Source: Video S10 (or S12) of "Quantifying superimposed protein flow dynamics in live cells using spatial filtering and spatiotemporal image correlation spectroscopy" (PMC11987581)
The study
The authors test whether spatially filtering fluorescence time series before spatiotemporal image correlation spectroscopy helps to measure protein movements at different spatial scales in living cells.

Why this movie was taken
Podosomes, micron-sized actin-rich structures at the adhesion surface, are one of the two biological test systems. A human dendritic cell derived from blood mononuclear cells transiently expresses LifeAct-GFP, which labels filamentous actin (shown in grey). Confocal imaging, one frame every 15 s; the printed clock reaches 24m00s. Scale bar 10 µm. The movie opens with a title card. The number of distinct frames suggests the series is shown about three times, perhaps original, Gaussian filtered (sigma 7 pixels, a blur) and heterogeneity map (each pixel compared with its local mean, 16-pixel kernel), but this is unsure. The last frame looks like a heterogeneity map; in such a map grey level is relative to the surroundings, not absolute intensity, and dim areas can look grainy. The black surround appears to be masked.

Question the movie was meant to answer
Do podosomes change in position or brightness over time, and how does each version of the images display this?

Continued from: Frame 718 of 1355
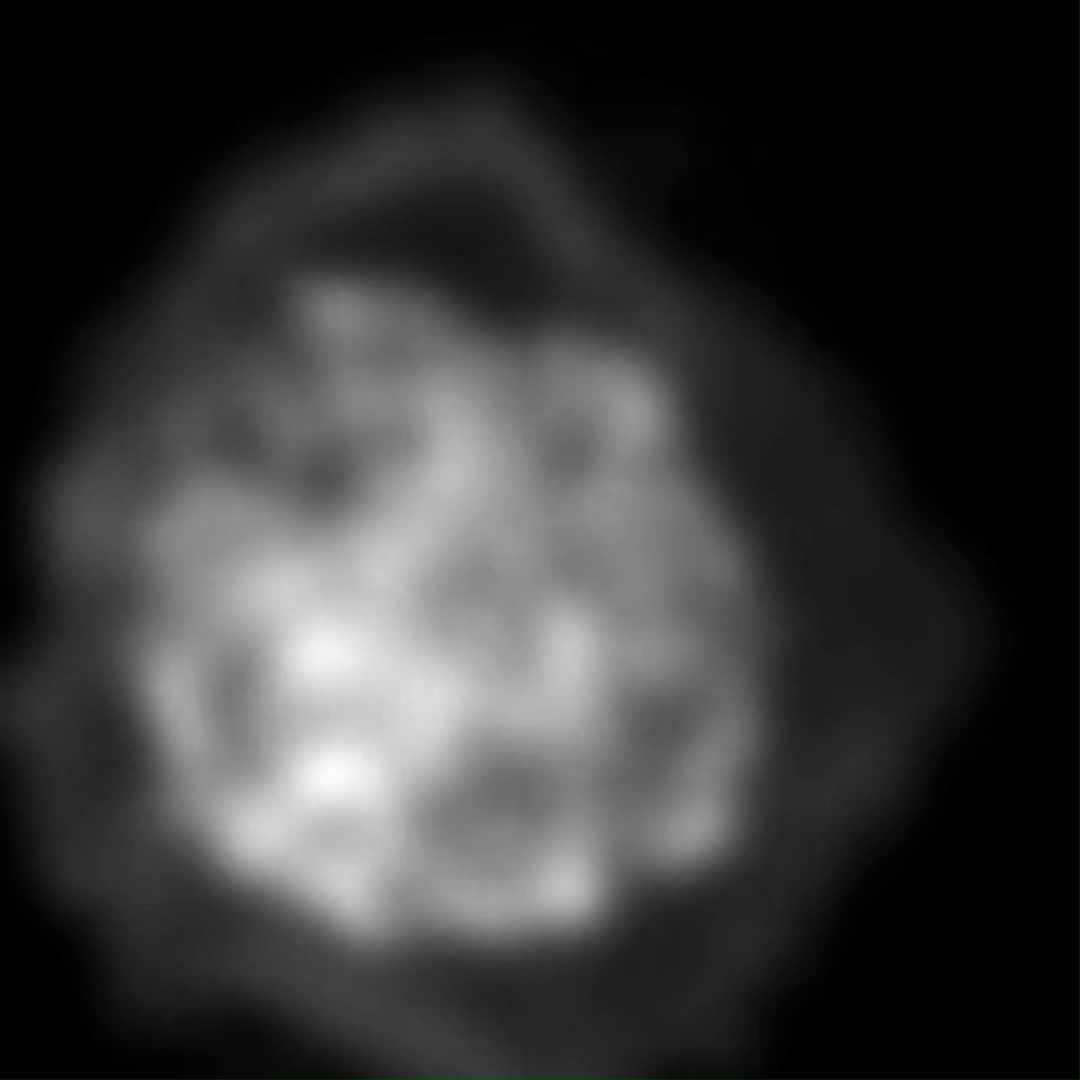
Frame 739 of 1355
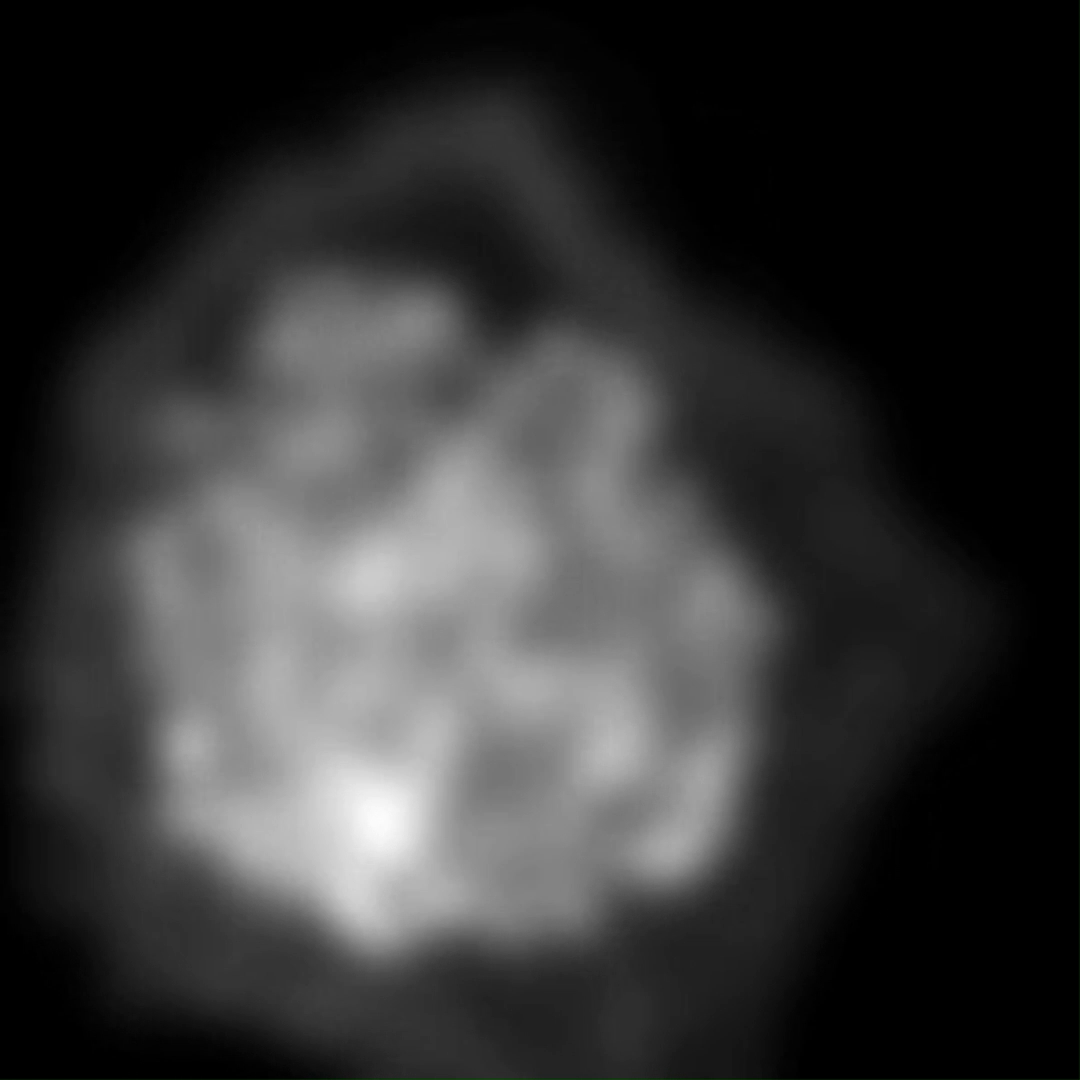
The podosome field first joins its separate actin concentrations, then narrows them to one lower focus, in just over a minute (to roughly 16:30, if the replay keeps pace). The two stacked maxima merge into a column from the upper flank to the lower rim. Its upper and middle parts then fade, while the focus beside the lower rim stays nearly in place, so cores probably weaken or dissolve higher up rather than travel down. The general dimming around it could be exaggerated by rescaling.

In the opposite half, an upright bar becomes a brief bridge to the column, then shrinks to a patch, perhaps as linked podosomes gain and lose actin in turn.

The upper flank splits into two lobes, one nearly cut off by an actin-poor strip, the other ringing a pocket. This deep notch matches the unfiltered 16:20 view better than the earlier, shallower one. The nearer flank's pocket fills, but the lower rim below the interior gap fades, so border cores do not always outlast interior ones.

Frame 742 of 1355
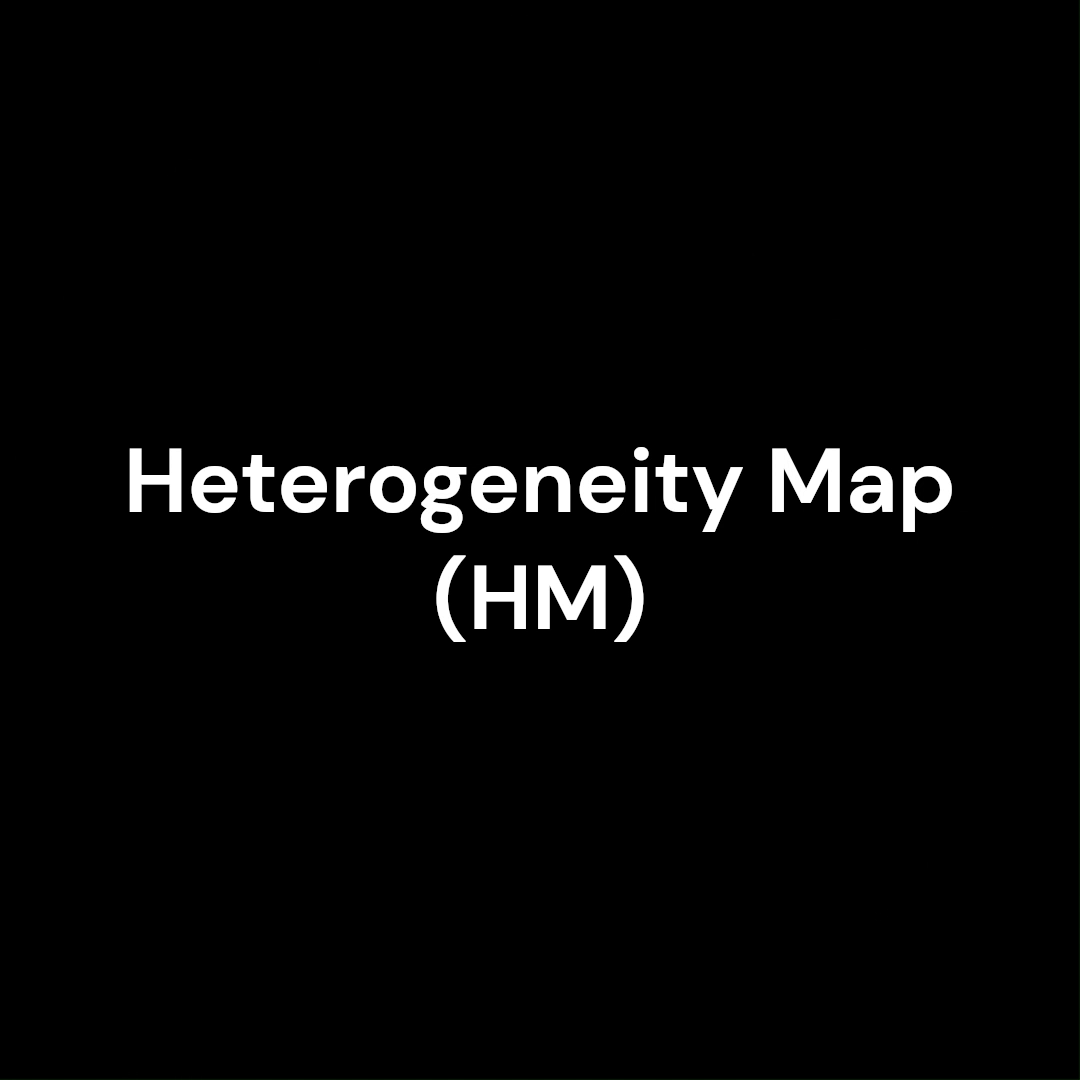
The title card shows no cell, so the dendritic cell's podosomes cannot be followed beyond the end of the filtered series. It confirms that a heterogeneity map follows, which shifts attention from neighbourhoods to single podosomes. Because LifeAct-GFP will be judged against its local mean, the off-centre haze and slow regional gains or losses should largely cancel. Compact actin cores should stand out, making it easier to see whether they stay, shift or vanish.

A brighter core will no longer mean more actin in absolute terms: its surroundings may simply have lost some. Rim cores may look strong partly because they border the actin-poor lamella, and dim lamella may show amplified noise.

The filtered replay lasted about as long as the unfiltered one and ended with a similar upper notch, which supports the pace I assumed. The clock reading of 24:00 has not yet appeared, so absolute rates remain uncertain.

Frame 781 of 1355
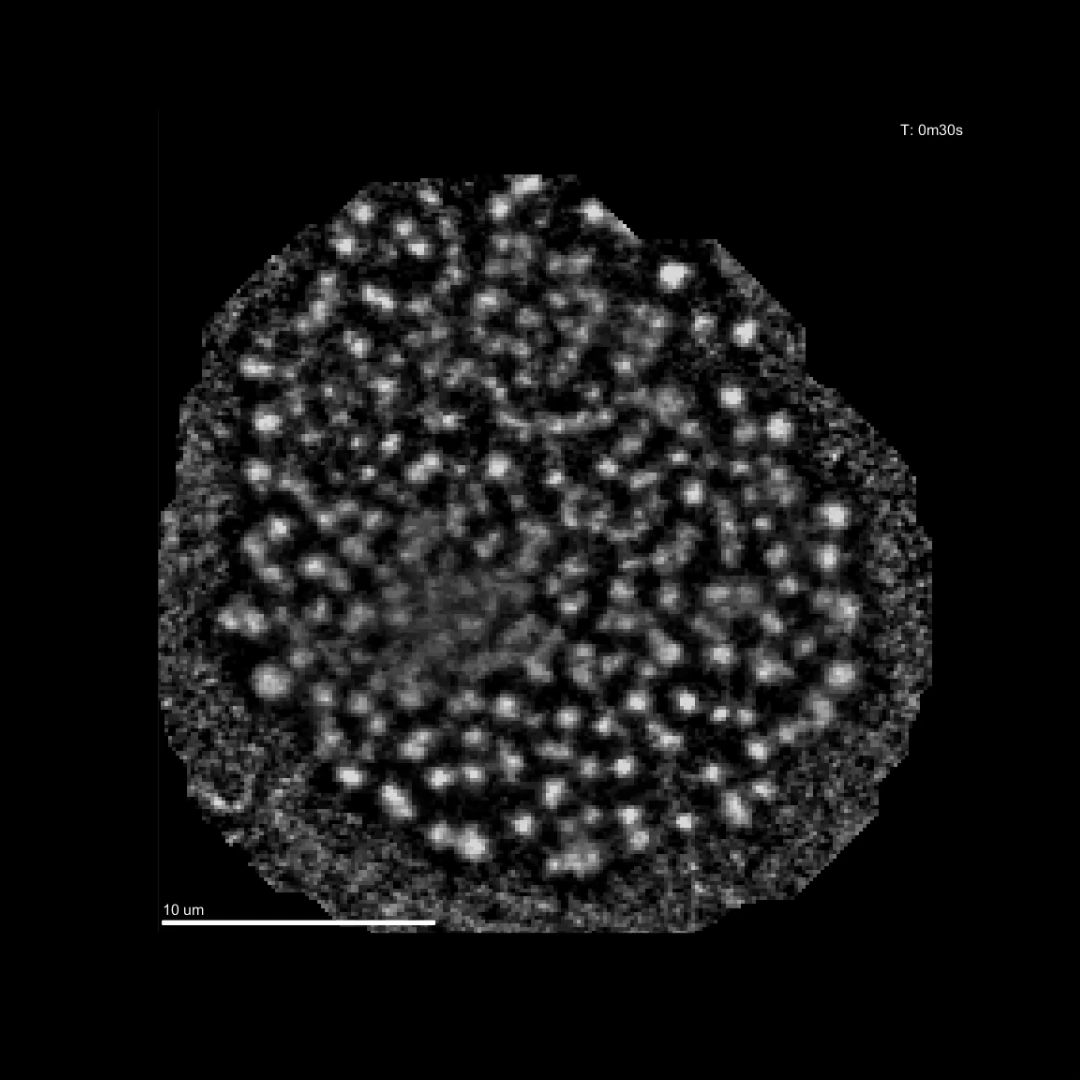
The dendritic cell is back near the start of the recording (clock 0:30), and its podosome field resolves into mostly separate actin cores. In the lower third they are compact, under about 1 µm across and roughly 1.5 to 2 µm apart, a spacing that leaves room for adhesive rings and contractile links between them. Upper central cores are finer, crowded and low in contrast, some joined into short arcs, perhaps younger or weaker podosomes or neighbours too close to resolve.

The off-centre haze does not simply cancel as I expected: its excess brightness has gone, but few distinct cores emerge there. Dense packing of strong cores therefore looks less likely as its sole cause; diffuse cortical actin, overlying cytoplasm or defocus probably dilutes core contrast, or cores are weak there.

Rim cores stand out partly because the lamella beside them is actin-poor, and the lamella's own grain is mostly amplified noise. Turnover and movement cannot be judged from this single map.

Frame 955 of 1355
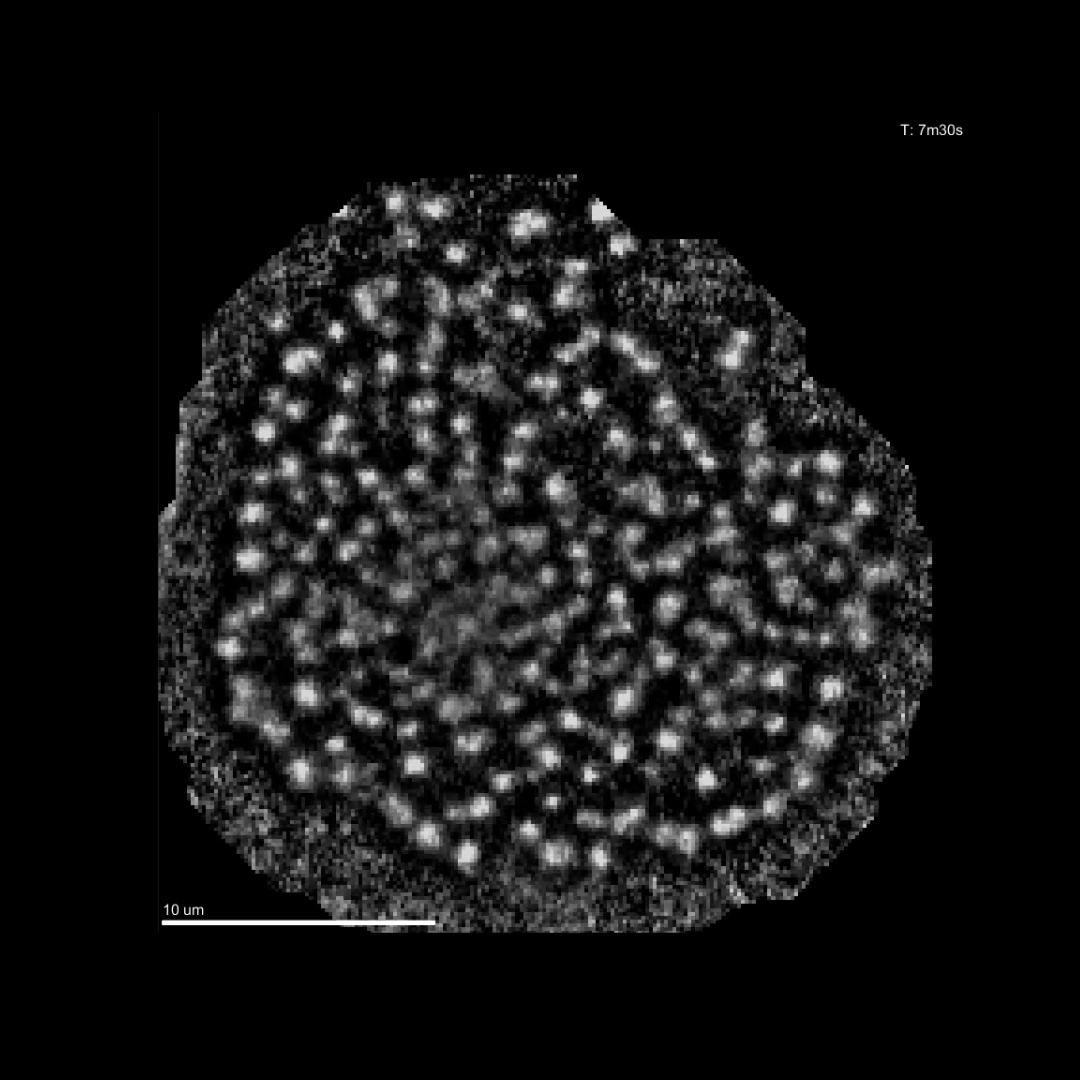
The dendritic cell keeps its podosome field while cores regroup within it, and from about 5:00 it withdraws podosomes from one upper shoulder. Isolated LifeAct-GFP cores stood there at 0:30. They dim nearly in place between about 5:15 and 6:45, leaving an isolated pair in lamella-like grain, and an oblique, almost continuous chain lights up along the new inner border within about a minute from 7:00. Local disassembly with fresh assembly behind it explains this better than inward travel, although contractile links could align the chain. The opposite shoulder also begins to thin from about 7:00.

The crowded, weak upper central cores give way by about 5:00 to fewer, better separated ones, perhaps as some grow while others dissolve or merge. About half the cores can be followed for two minutes, interior ones as well as those at the rim. Beaded cores persist along the lower border. The off-centre zone keeps low contrast, with only transient arcs and faint cores, so its haze is probably not a momentary focus error.

This clock advances in 15 s steps through the same images that the unfiltered clock counted in 10 s steps, so times quoted earlier ran a third short: the thinning placed at 4:00 to 6:40 belongs at about 6:00 to 10:00.

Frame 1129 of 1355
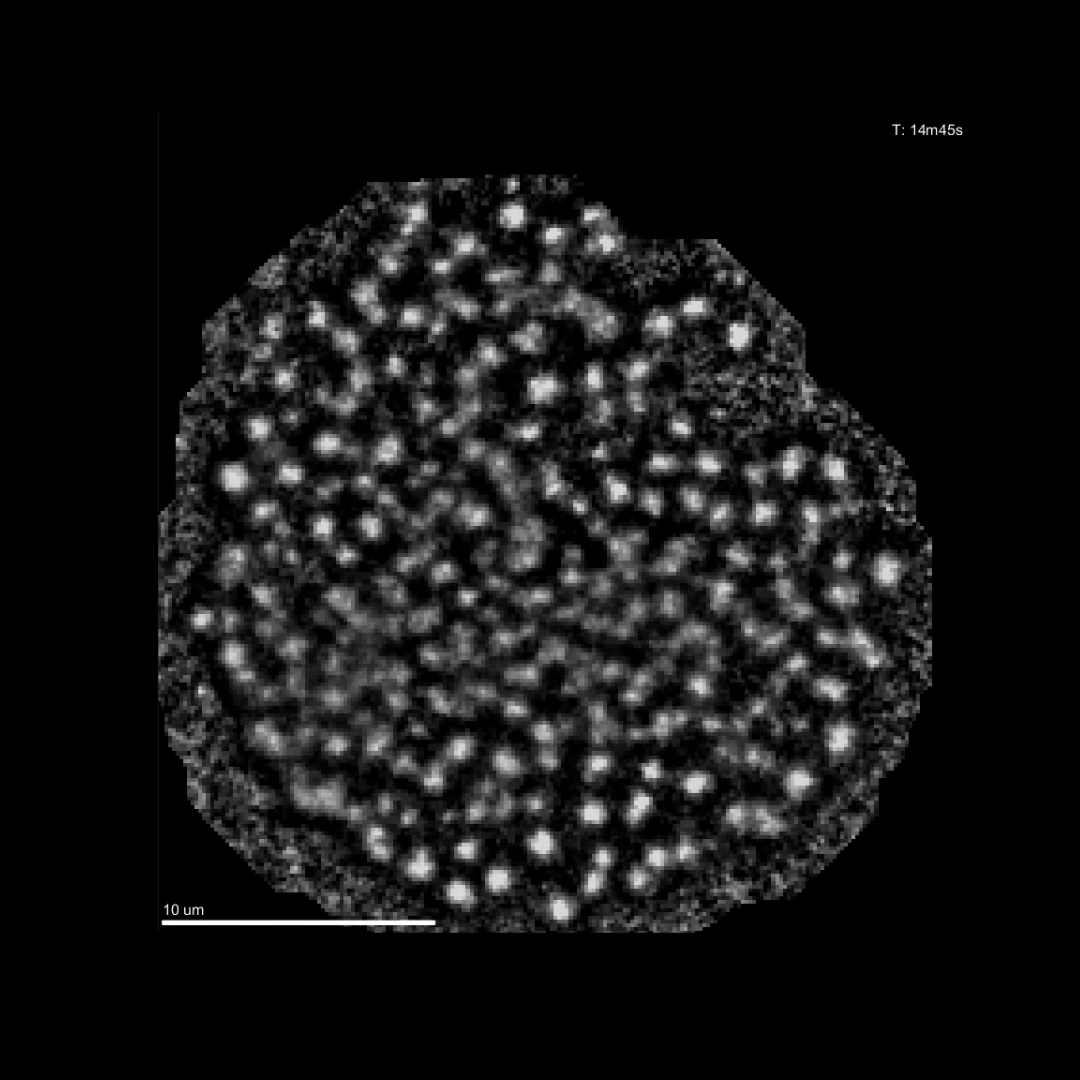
The dendritic cell reverses its retreat from the upper shoulder and extends its podosome field below, so the earlier loss was local and temporary. The oblique chain at the shoulder breaks up by about 9:00 and the isolated pair fades, leaving the shoulder barest near 10:00. A single core then assembles in that bare ground, and separate cores fill it between about 12:00 and 13:00. By 14:45 a lamella-like gap has reopened behind a few outer cores, suggesting repeated local assembly and disassembly. The opposite shoulder, thinned over the same first minutes, partly refills by 12:00 and dips again near 13:15, so the two shoulders are not fully independent.

Along the lower border, the beaded chain loosens into distinct LifeAct-GFP cores. The border ends roughly 0.5 to 1 µm farther out, with one core nearly 2 µm out. That core appears beyond the old border between 10:00 and 11:00 and its site stays occupied, so new assembly contributes; some rim cores also creep outward. One lateral-border site is occupied from 8:45. Such persistence is not special to the rim: interior cores can be followed from image to image at least as long.

The off-centre zone gains crowded, weak cores where contrast had been smooth, leaving its faintest part nearer the lower flank. Core growth, less overlying cytoplasm or better focus could explain this.

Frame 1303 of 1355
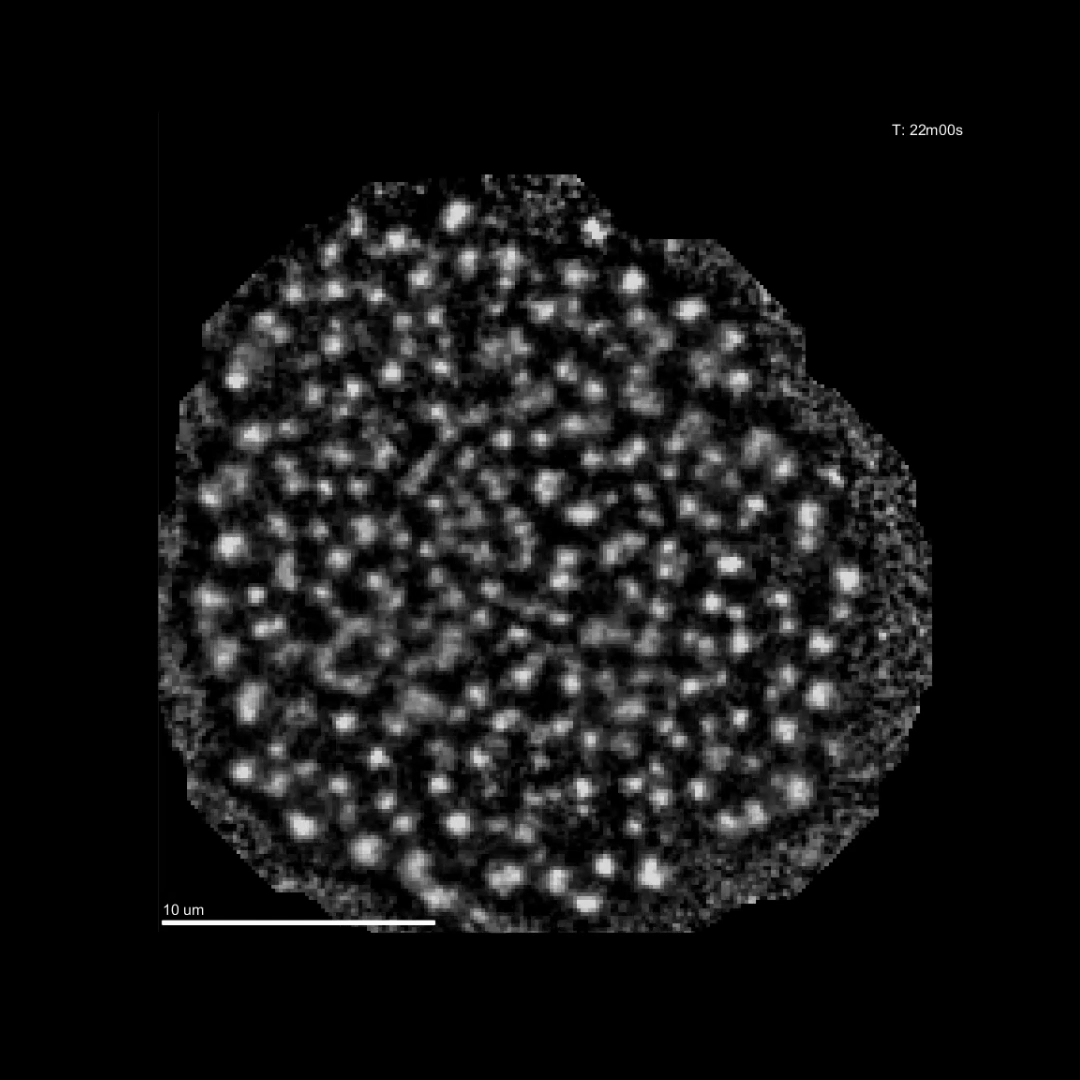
The dendritic cell restores podosomes along its upper shoulders and lower flank while giving up ground on one lateral border. The lamella-like gap at the notched shoulder fills with LifeAct-GFP cores from about 16:00 and is still occupied at 22:00. The opposite shoulder is not bare before that: cores occupy it from about 15:00 to 18:45, thin again between about 19:30 and 20:15, and return to their densest by 21:30. Local assembly and loss thus recur there within minutes. The lateral border below the notched shoulder draws in by nearly 2 µm between about 15:15 and 16:15 and only partly recovers, leaving a wider core-poor lamella. Its cores dim nearly in place rather than travelling inward, so disassembly is the likelier cause than contractile links pulling them in, although local focus could contribute.

More than half the cores can be followed for two minutes and about 40% for four, interior and rim alike. Some 56 span the whole interval, typically with net shifts of about 0.4 µm, so turnover is rapid for many podosomes but not all. Between about 17:00 and 19:30 the faint zone spreads toward the upper middle, then largely resolves into cores, through core growth or a change in focus or overlying cytoplasm. A straight streak about 2.5 µm long there at 22:00 may be an actin bundle or merging cores.

